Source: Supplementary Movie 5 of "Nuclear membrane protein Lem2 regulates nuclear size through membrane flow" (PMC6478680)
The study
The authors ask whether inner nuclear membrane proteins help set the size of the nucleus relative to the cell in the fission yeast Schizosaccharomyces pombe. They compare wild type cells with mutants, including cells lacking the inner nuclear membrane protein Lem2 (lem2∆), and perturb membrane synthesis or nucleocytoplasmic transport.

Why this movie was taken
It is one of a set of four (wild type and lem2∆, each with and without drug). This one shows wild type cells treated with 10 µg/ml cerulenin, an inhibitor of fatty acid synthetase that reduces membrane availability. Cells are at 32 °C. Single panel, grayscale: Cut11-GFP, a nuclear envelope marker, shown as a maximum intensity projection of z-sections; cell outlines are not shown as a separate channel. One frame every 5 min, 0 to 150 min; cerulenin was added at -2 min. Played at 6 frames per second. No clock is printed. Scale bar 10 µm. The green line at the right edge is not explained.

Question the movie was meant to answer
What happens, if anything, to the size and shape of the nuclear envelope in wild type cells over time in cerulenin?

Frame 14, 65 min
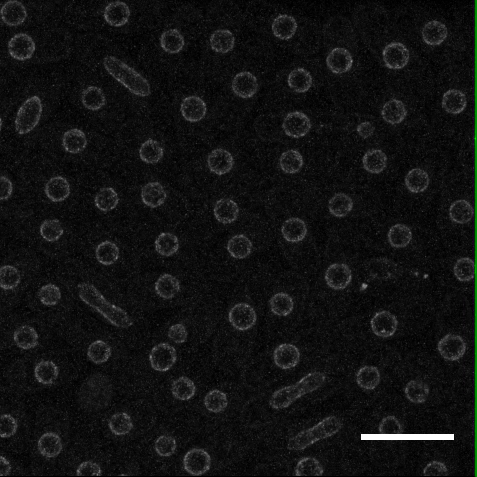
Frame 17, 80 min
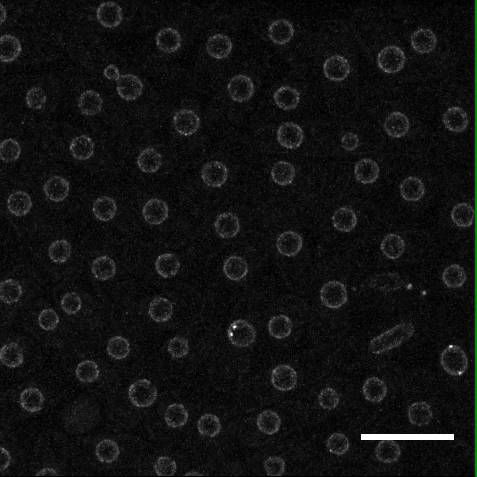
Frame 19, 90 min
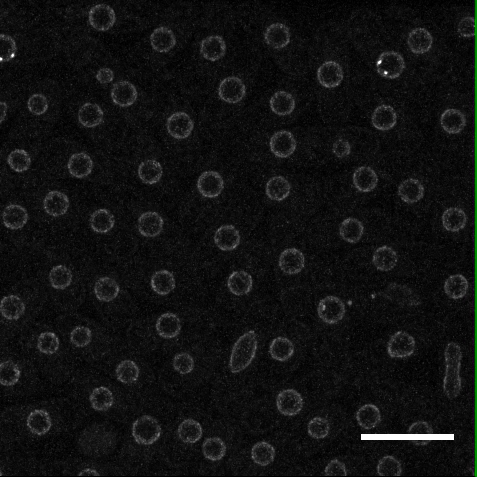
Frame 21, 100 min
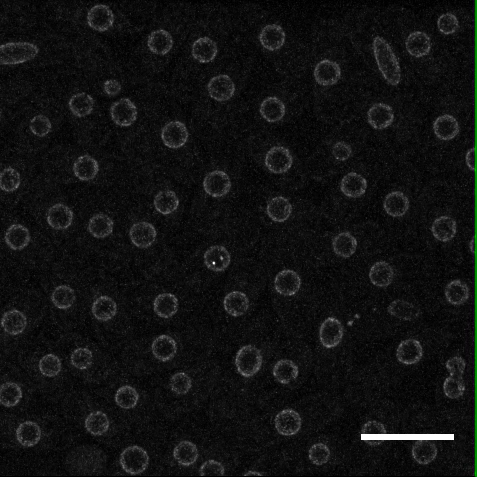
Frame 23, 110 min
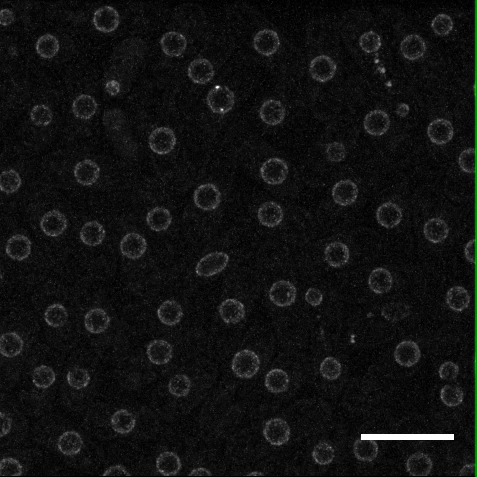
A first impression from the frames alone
Small daughters catch up in size under cerulenin, with dim, sparse Cut11. Seen: the test nucleus's small daughter widens from about 2.0 µm at 65 min to roughly 2.3 µm near 100 min and about 2.5 µm by 120-150 min, while its sister stays near 3 µm until it leaves the field. The daughter's envelope is fainter and hazier than its neighbours'. The second small daughter is also persistently dim and seems to widen. Established: nuclei that are too small for their cytoplasm are known to grow back toward the normal ratio. Inference: this growth appears faster than that of ordinary interphase nuclei in the same drug (0.2 falling to 0.1 µm per hour), so size correction may claim scarce ER membrane, with pore protein lagging behind surface. If so, interphase growth is not limited simply by total lipid. Sizes are rough readings from the contact sheets.

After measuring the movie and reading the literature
Two undersized nuclei regrow under cerulenin, diluting Cut11
In yeast whose fatty acid synthesis is blocked, two undersized nuclei from lopsided divisions enlarged for 85 minutes faster than all 20 measured neighbours while a pore protein in their envelope thinned out, but five other undersized nuclei in the same field showed no such thinning and some shrank or stalled.

Tests that the claim needs and lacks come first. No untreated unequal division was seen, cell outlines and chromatin are absent from this movie, and a template-free diameter check with an age-matched comparison crashed. What follows rests on ring fits and visible crops.

Cerulenin starves fission yeast of new fatty acids, and some mitoses then split the nucleus unequally. Do the small daughters regrow, and are their envelopes poor in the pore protein Cut11? For the two nuclei named, yes. Over 85 minutes one widened from about 1.8 to 2.25 µm and the other from 1.45 to 1.95 µm. Surface is the fair measure: 4.75 and 4.31 µm² per hour, against a median of 1.39 and a maximum of 2.56 in 20 interphase neighbours. Long-tracked untreated nuclei gain 3.9-5.2, so these two are not unusually fast; they escape a slowdown that affects the others.

Both also dilute Cut11. Relative to size the first fell from 0.96 to 0.72 and the second from 0.87 to 0.71, below all 74 normal-sized tracks, 0.85-1.22. Neighbours' Cut11 rises, so bleaching is not the cause. Ring width is normal, but the interior is relatively hazy, so a z-range effect is not excluded.

The counts limit the claim. Of nine small nuclei, six gained surface faster than the fastest neighbour, two of these from only 6-7 points; one was flat and two shrank. Only two of seven measured diluted; three others grew without falling below expectation. In Movie 1, five of 17 small-born nuclei grew and four shrank; growth went with falling ring height (Spearman -0.61, P 0.009) but not significantly with projected total Cut11.

The paper passages and Fig. 2 mention aberrant mitoses but plot interphase cells only; the supplementary figure images were not viewed. Catch-up is known: low N/C ratios correct rapidly, including after asymmetric nuclear division, and an osmotic model explains it. What is left is growth under cerulenin with Cut11 dilution, which contrasts with a report of constant pore density and of growth blocked by cerulenin in arrested cells.

The preferred reading, about even odds, is size homeostasis fed by existing membrane with Cut11 lagging in some cells. Membrane source, N/C trigger and pore number are untested. Loss of the cut11 chromosome from the small nucleus would explain dilution in only some of them and remains a serious rival. Chromatin, z-stacks and outlines would decide.

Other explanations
1. UNEQUAL CHROMOSOME PARTITION, about 20%. A nucleus lacking the cut11 locus, or aneuploid, would enlarge without making new Cut11-GFP. It fits dilution in only 2 of 7 and the flat total of the test daughter (0.03/h); the second daughter's gain (0.22/h) fits less well. No chromatin marker, untested.

2. EDGE OF THE Z-RANGE OR FOCUS, about 12%. For: relatively hazy interior (I/A 0.31-0.38). Against: ring no broader than neighbours, and rings dim while growing, whereas coming into focus should brighten. No z-planes, so not excluded.

3. SWELLING OF A FAILING NUCLEUS, about 10%. One small nucleus's cell filled with haze and another shrank and brightened, but the two named nuclei stay round and grow steadily to 150 min.

4. PROJECTION OPTICS, about 5% alone. Similar-sized 257, 263, 267 read at or above expectation, and the ratio worsens as nuclei enlarge; but for the smallest sizes the expectation is extrapolated.

5. BLEACHING: against, since neighbours' projected Cut11 rises, median 0.14/h.

6. POST-MITOTIC EXPANSION: contributes at an unknown level, since the age-matched test failed. Against it as the whole cause: growth is sustained over 85 min.

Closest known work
NEAREST, PMC6899009 (Cantwell & Nurse 2019; opened, passages): low and high N/C ratios correct rapidly in pom1∆ cells and in wild-type cells after rare asymmetric nuclear division (n=44). Same: catch-up of undersized nuclei. Differs: the cerulenin search returned no passage, and no Cut11 density was seen there.

PMC8967992 (NPC density by SIM; opened, passages): density constant over a wide range of sizes; 10 µM cerulenin blocked growth of arrested cdc25.22 nuclei with density maintained; 8 of 20 sister pairs nonetheless differ by 20% or more. Differs: here two nuclei grow in cerulenin (10 µg/ml) while Cut11 falls to 0.71-0.72 of expectation. The sister-pair variation weakens the contrast for a static level but does not describe a progressive fall.

PMC9410708 (Lemière 2022; opened, passages): passive osmotic explanation of N/C correction, ER named as a membrane reservoir; pom1∆ cells with equal nuclei.

PMC5436639 and PMC8491657: abstracts only.

LEFT AS NEW: catch-up of 2 nuclei with fatty acid synthesis blocked, and its coincidence with Cut11 dilution.

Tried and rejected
First detection threshold gave hundreds of false rings and one run died; both replaced. Rejected on measurement: "all small daughters catch up" (3 of 9 here and 12 of 17 in Movie 1 do not), "all small daughters are Cut11-poor" (5 of 7 are not), "dim from birth" for the test daughter (0.96), bleaching. Not completed: template-free diameter check and age-matched daughters, sister growth, N/C ratio, any measurement in lem2∆.

